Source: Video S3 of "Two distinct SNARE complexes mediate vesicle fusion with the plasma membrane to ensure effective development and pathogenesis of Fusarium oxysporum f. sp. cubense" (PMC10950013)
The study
The authors delete or GFP-tag SNARE proteins, which help vesicles dock and fuse with target membranes, in Fusarium oxysporum f. sp. cubense tropical race 4. They test what these proteins do in secretion, growth and infection of banana, and where each one sits in the hyphae.

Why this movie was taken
It is part of the localization work on FocSnc1, a SNARE of the R class (yeast relatives Snc1/Snc2). A growing hypha expresses GFP-FocSnc1 (green, the only channel). According to the text, the GFP fusion was put into the FocSNC1 deletion mutant, where it restored the mutant's defects; the methods describe such constructs as driven by the native promoter. Single panel, live spinning-disk confocal imaging with a 100x oil objective. The printed clock runs from about 0.8 s to 3 min 0.2 s over 79 frames, about 2.3 s apart if evenly spaced. Scale bar 10 µm.

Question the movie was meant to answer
Where is GFP-FocSnc1 in a growing hypha, and does its distribution change or move over time?

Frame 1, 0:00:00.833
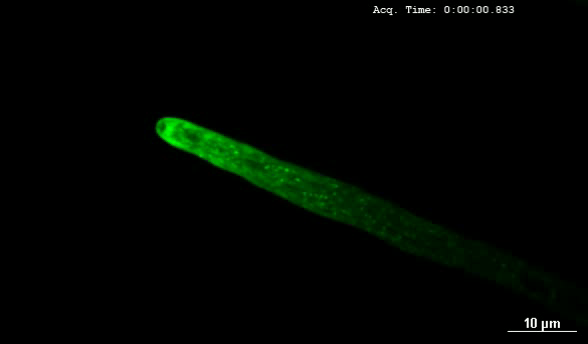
A Fusarium hypha grows only at its tip. Secretory vesicles carry membrane and wall-building enzymes along the cytoskeleton to the apex. There, in fungi generally, an R-SNARE of the Snc1 type on the vesicle pairs with Q-SNAREs on the plasma membrane to drive fusion. In yeast and Aspergillus, Snc1 relatives are then retrieved by endocytosis, in A. nidulans from a collar just behind the tip, and sent out again [PMC10252874]. GFP-FocSnc1 can therefore mark both carriers and target membrane, and the movie tests whether this pool stays put or moves as the hypha grows.

At the start, the hypha is strongly polarized: GFP-FocSnc1 is strongest in the first 5 µm and falls to half only 15 to 20 µm back. It outlines the apical dome and fills a bright band just behind it, but a small round area at the very apex is dim. That area could be part of the Spitzenkörper, the vesicle-organizing centre, or an organelle excluding the fusion; one channel cannot decide. The larger dim patches farther back are probably nuclei or vacuoles; one about 60 µm back has a faint FocSnc1-bearing rim. Many puncta lie subapically, consistent with secretory carriers or recycling endosomes. Neither their movement nor tip growth can be judged from a single frame.

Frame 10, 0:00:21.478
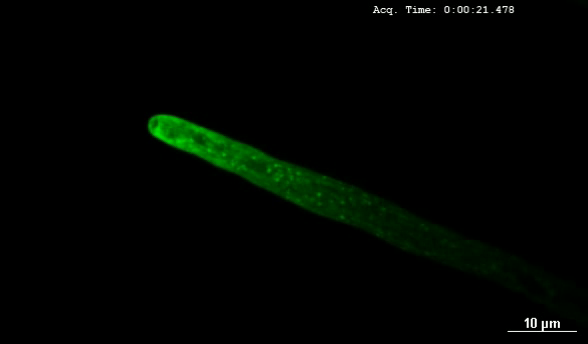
The hypha is growing: its apex advances about 1.2 µm in 20.6 s, roughly 3.5 µm per minute, while the outline of the older hypha does not shift. New membrane and wall must be added continuously at the dome, and the FocSnc1 pool keeps up, with GFP-FocSnc1 still outlining the apex and strongest near the tip. Individual secretory vesicles are probably too small and crowded to resolve, so they may contribute to the apical haze.

The small dim area also moves forward with the apex. That fits a tip-anchored structure such as the Spitzenkörper region better than a passively drifting organelle, though one channel cannot prove it. The bright band behind it becomes more diffuse, through redistribution, a focal change or slight bleaching.

Farther back, the puncta rearrange and a cluster becomes clearer 15 to 20 µm behind the tip. They are probably mobile carriers or endosomes, but at this sampling their individual directions cannot be followed securely. About 54 µm back, just ahead of the rimmed dim organelle, a faint elongated FocSnc1 compartment becomes visible by the end of the interval.

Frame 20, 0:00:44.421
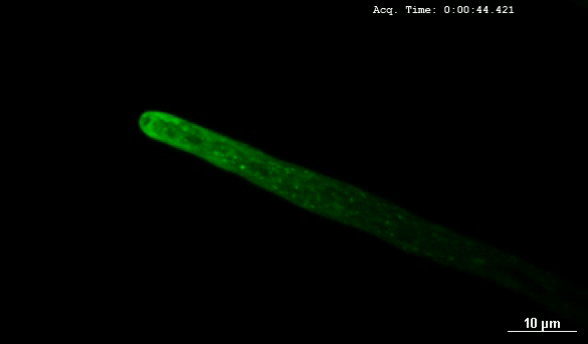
The hypha keeps elongating at the same pace, with the apex advancing about 1.4 µm in 23 s, or about 3.6 µm per minute. GFP-FocSnc1 still outlines the dome and is strongest near it. Known Snc1 biology would explain this by continuing vesicle delivery and retrieval, although neither fusion nor endocytosis is resolved here. The dim apical area also keeps its place behind the dome throughout, strengthening the case for a tip-anchored region.

The inner compartments behave in two ways. One bright spot about 15 µm behind the tip stays almost fixed relative to the older hypha, so the apex grows away from it; it is probably a tethered endosome or another membrane compartment. Around it, the cluster disperses and small puncta become visible closer to the tip, by movement, turnover or passage through the focal plane.

The elongated compartment more than 50 µm back instead travels almost 3 µm tipward, roughly twice as far as the apex, while much of the older hypha's interior drifts forward at about 2 µm per minute. Tipward cytoplasmic flow, known from other hyphae [PMC12069525], probably contributes, perhaps with motor-driven transport of the compartment.

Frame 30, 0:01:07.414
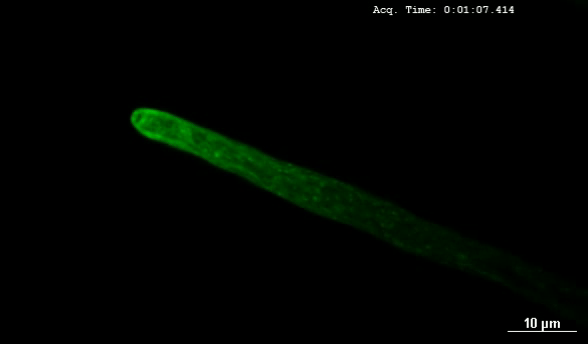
The hypha keeps extending at about 3.4 µm per minute, its apex advancing roughly 1.3 µm, and GFP-FocSnc1 remains concentrated at the moving tip. The dim apical area travels forward with the dome. A larger dim patch, initially about 9 µm behind the tip, does not: it becomes indistinct, then a similar patch is seen near the same part of the hypha while the apex grows away. It is probably an organelle that excludes FocSnc1, such as a nucleus or vacuole.

The bright punctum noted earlier holds its position but fades into the surrounding signal, and its neighbours also become less distinct. Its compartment may have lost FocSnc1 or left the focal plane; bleaching could contribute. Near the tip, the flanks now stand out more against the interior, consistent with FocSnc1 at the plasma membrane or in a cortical recycling pool, though a small focal shift would also sharpen this edge.

The distant compartment moves about another 2 µm tipward, mostly in the first half of the interval, and then nearly stalls about 52 µm behind the apex. The older cytoplasm keeps drifting forward at 1 to 2 µm per minute.

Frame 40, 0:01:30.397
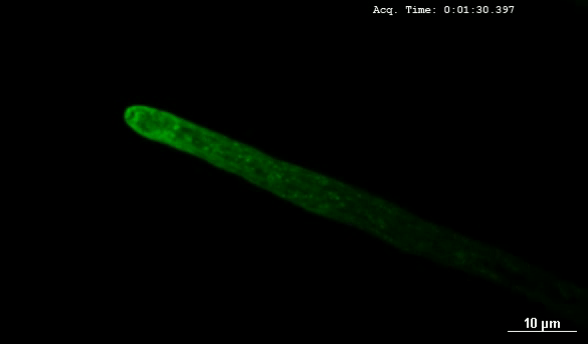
The hypha keeps extending but begins to slow, its apex advancing about 1.1 µm in 23 s, or just under 3 µm per minute, while the FocSnc1 pool behind it reorganizes. GFP-FocSnc1 still outlines the dome, and the small dim apical area still travels with it, although its contrast varies.

A brighter, uneven zone of FocSnc1 develops about 4 to 7 µm behind the apex, first mainly along one flank and persisting to the end of the interval. It extends into the cytoplasm, so it is probably a cluster of recycling endosomes or carriers rather than plasma membrane alone; a focal change could contribute. An endocytic collar might supply it, but uptake is not resolved here.

Farther back, the large dim patch loses its clear outline and puncta become more distinct around smaller dim areas. These FocSnc1-bearing compartments keep rearranging, but their directions remain uncertain. The distant compartment, about 53 µm back, barely advances, although the cytoplasm around it still drifts slowly tipward.

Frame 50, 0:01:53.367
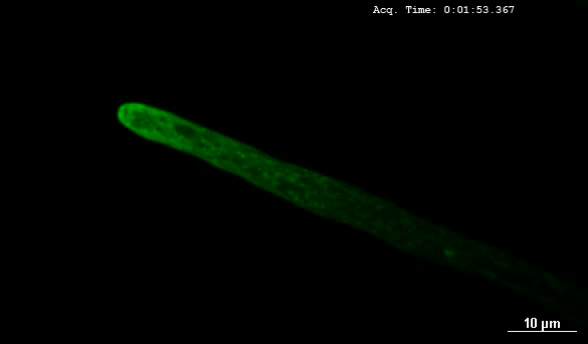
The hypha keeps growing, its apex advancing about 1 µm in 23 s, or 2.6 µm per minute, and the FocSnc1 gradient moves with it. GFP-FocSnc1 still outlines the dome. A bright crescent behind the small dim apical area sharpens early, then weakens as that area loses contrast, so the tip-anchored region persists while the membranes around it probably reorganize.

The subapical pool stays dynamic. It first concentrates along one flank about 5 µm behind the apex, then spreads rearward and evens out, as expected if clustered carriers or endosomes disperse. Beside it, an elongated dim patch becomes distinct and holds nearly still while the apex leaves it about 10 µm behind. It is probably a nucleus or vacuole moving into focus or being outlined as FocSnc1 redistributes.

About 52 µm back, the elongated compartment becomes a bright, compact punctum at about 1:42 and resumes moving, about 1.6 µm tipward. The cytoplasm around it drifts forward too, so it may be carried by flow rather than tethered. In Neurospora, prevacuolar compartments keep their distance from the tip in this way [PMC10124863]; the identity of this one is unknown.

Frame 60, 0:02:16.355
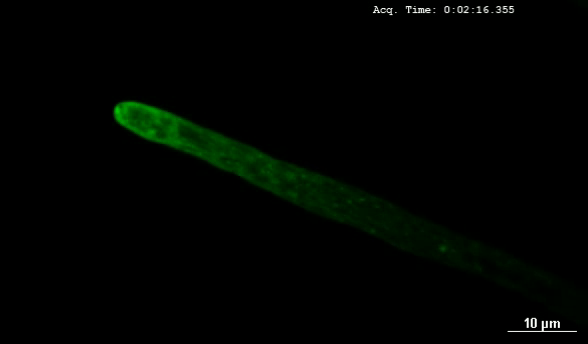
The hypha is still growing but has slowed: its apex advances only about 0.6 µm in 23 s, or 1.6 µm per minute. Tip growth is known to pulse in other fungi, but one interval cannot separate a pulse from a lasting slowdown or light stress.

GFP-FocSnc1 remains polarized at the dome. From about 2:00 it brightens at the extreme apex, where a compact spot forms just in front of the small dim area, and that area and the crescent behind it lose definition. Vesicles may be accumulating or the Spitzenkörper region reorganizing, though a focal shift could contribute.

Behind it, FocSnc1 separates into bright flanks, subapical patches and a band across the hypha, around a broader dim interior. The band sits just ahead of the elongated dim patch and holds roughly still as the apex advances, so it is probably endomembrane or cytoplasm packed against an excluding organelle.

The distant punctum moves about 1 µm tipward, mostly in the first half of the interval, and the older cytoplasm drifts forward at a similar or slightly slower speed. Both fit continued bulk flow toward the tip.

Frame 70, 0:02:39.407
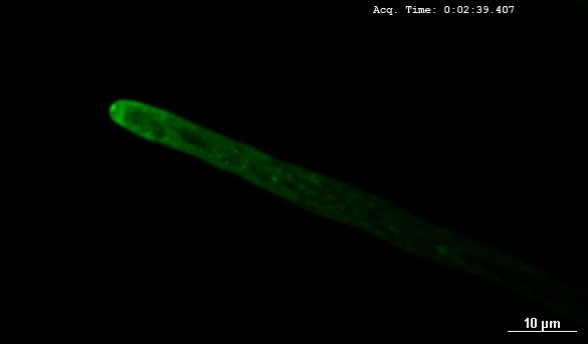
The hypha keeps growing at its slower pace: the apex advances about 0.65 µm in 23 s, or 1.7 µm per minute, with no visible pause or burst. The slowdown now spans two intervals without deepening, so a very brief pulse is less likely, but a longer oscillation or light stress remains possible.

FocSnc1 becomes more tightly focused at the tip. The crescent behind the small dim apical area regains definition and brightens, and the spot at the extreme apex, after a brief dip, becomes brighter and more compact, while the patches and transverse band farther back fade. Carriers may be accumulating at the apex because delivery exceeds fusion or retrieval, but a focal shift could contribute.

A round dim patch, about 2 µm wide, emerges along one flank 7 to 8 µm behind the tip, near the elongated patch, which stays nearly still. Both probably exclude FocSnc1, as vacuoles or nuclei would.

The distant punctum stops and dims, and the tipward drift of the older cytoplasm falls close to zero at the same time. The shared stop suggests that the punctum was largely carried with the cytoplasm, and that bulk flow weakened after tip growth slowed.

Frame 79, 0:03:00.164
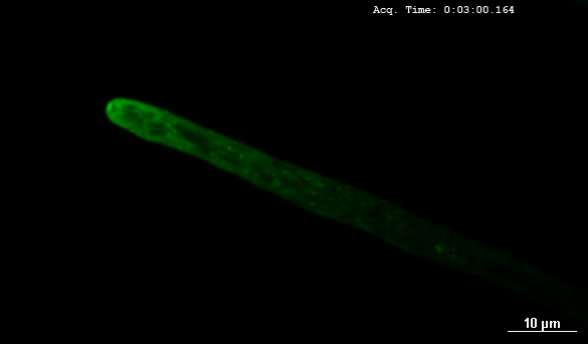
The hypha still grows at the slow pace: its apex advances about 0.5 µm in 21 s, or roughly 1.5 µm per minute, less than half the early rate. Growth has therefore settled near 1.6 µm per minute rather than continuing to fall. Imaging stress is possible, but a slow oscillation is not excluded.

FocSnc1 stays concentrated at the dome, but the tip reorganizes. The bright apical spot peaks at about 2:46, then weakens, although it remains the brightest point of the hypha, while the crescent behind the small dim area becomes less distinct. Carriers may be fusing or dispersing, or leaving the focal plane.

The round dim patch stays near the elongated one, then FocSnc1-bearing strands appear across it and divide it into smaller dim areas. This favours clustered vacuoles over a single nucleus, although overlying endomembranes could look similar. The older cytoplasm shows almost no net drift, and the distant punctum barely moves until a small tipward step at the end.

Over three minutes, FocSnc1 keeps its apical polarity while its internal pools keep rearranging; the movie does not resolve individual fusion or recycling events.

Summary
A Fusarium hypha extends at its tip, where vesicles deliver membrane and wall material. In related fungi, Snc1-type R-SNAREs help these vesicles fuse and are then retrieved by endocytosis near the apex [PMC10252874]. Such recycling probably maintains the FocSnc1 gradient here, but neither fusion nor uptake is resolved.

The apex advances about 7.7 µm in three minutes: about 3.5 µm per minute until 1:15, 2.7 until 1:55, then a steady 1.6. GFP-FocSnc1 stays concentrated at the moving dome, and a small dim area travels just behind it with decreasing contrast. A bright spot forms at the extreme apex from about 2:00, as growth slows, and peaks at 2:46. Subapical pools rearrange: FocSnc1 gathers in an uneven zone 4 to 7 µm back by 1:30, in flanks and a transverse band by 2:16, and around clustered dim areas at 3:00. Larger dim patches near the tip, probably vacuoles or nuclei, stay behind as the apex grows away. Farther back, the cytoplasm drifts tipward at 1 to 2 µm per minute for most of the movie and almost stops after 2:16.

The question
The movie answers this partly. Where FocSnc1 is, at the scale of the hypha, is clear: GFP-FocSnc1 is enriched toward the tip, outlines the apical dome, and also marks subapical cytoplasm and puncta (0:00, 0:44). It shows no distinct line along the older plasma membrane, whereas GFP-FocSso1 in the companion movie does, so FocSnc1 is not held detectably along the whole cell surface. Its distribution is dynamic: the apical pool advances with the tip in every frame shown, while the internal pattern changes (compare 0:44, 1:30, 2:16 and 3:00). Signal falls by about a fifth in the first 2 µm but by nearly half 2 to 20 µm back, and only a quarter 30 to 50 µm back, so uniform bleaching alone does not explain the change; focus could contribute. What remains unclear is which membranes carry it. Without a second marker, plasma membrane cannot be separated from cortical vesicles, or endosomes from Golgi. Most puncta cannot be tracked securely at 2.3 s sampling, so vesicle delivery and recycling remain inferred.

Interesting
1. A small dim area rides just behind the apex. It may be a Spitzenkörper core or vesicle class lacking FocSnc1, which would mean not all apical vesicles carry this SNARE. In Aspergillus oryzae, by contrast, the Snc1 relative is found mainly in the Spitzenkörper [PMC10252874]. Its tip anchoring is moderately certain, its identity weak. Test: co-image FM4-64, a chitin synthase or an exocyst marker.

2. Growth falls to less than half and then holds, while an apical FocSnc1 spot appears. Vesicle supply may temporarily exceed fusion. In Botrytis, rounder vesicle clusters go with faster growth and crescents with slower [PMC12704382], so a compact spot in a slowing tip is unexpected. The slowing and the spot are well supported, their link is not. The companion FocSso1 hypha also slows, though less, so imaging stress is plausible. Test: vary the light dose, record longer, and measure growth against apical intensity in z-stacks.

3. One compartment keeps 52 to 54 µm behind the apex from about 0:21 to the end. It moves about 8 µm tipward, fastest before 1:00, condenses into a punctum by 1:45, and stops with the surrounding cytoplasm after 2:16. Neurospora prevacuolar compartments keep pace with the tip by bulk flow [PMC10124863], and tipward streaming accompanies growth in Trichoderma [PMC12069525]. The movement is well supported; flow as its main cause is moderately likely, since early on the compartment outran both the apex and the surrounding drift, and its identity is a guess. Test: Rab5, Rab7 and late-Golgi markers with an inert particle to report flow, and microtubule or actin inhibitors.

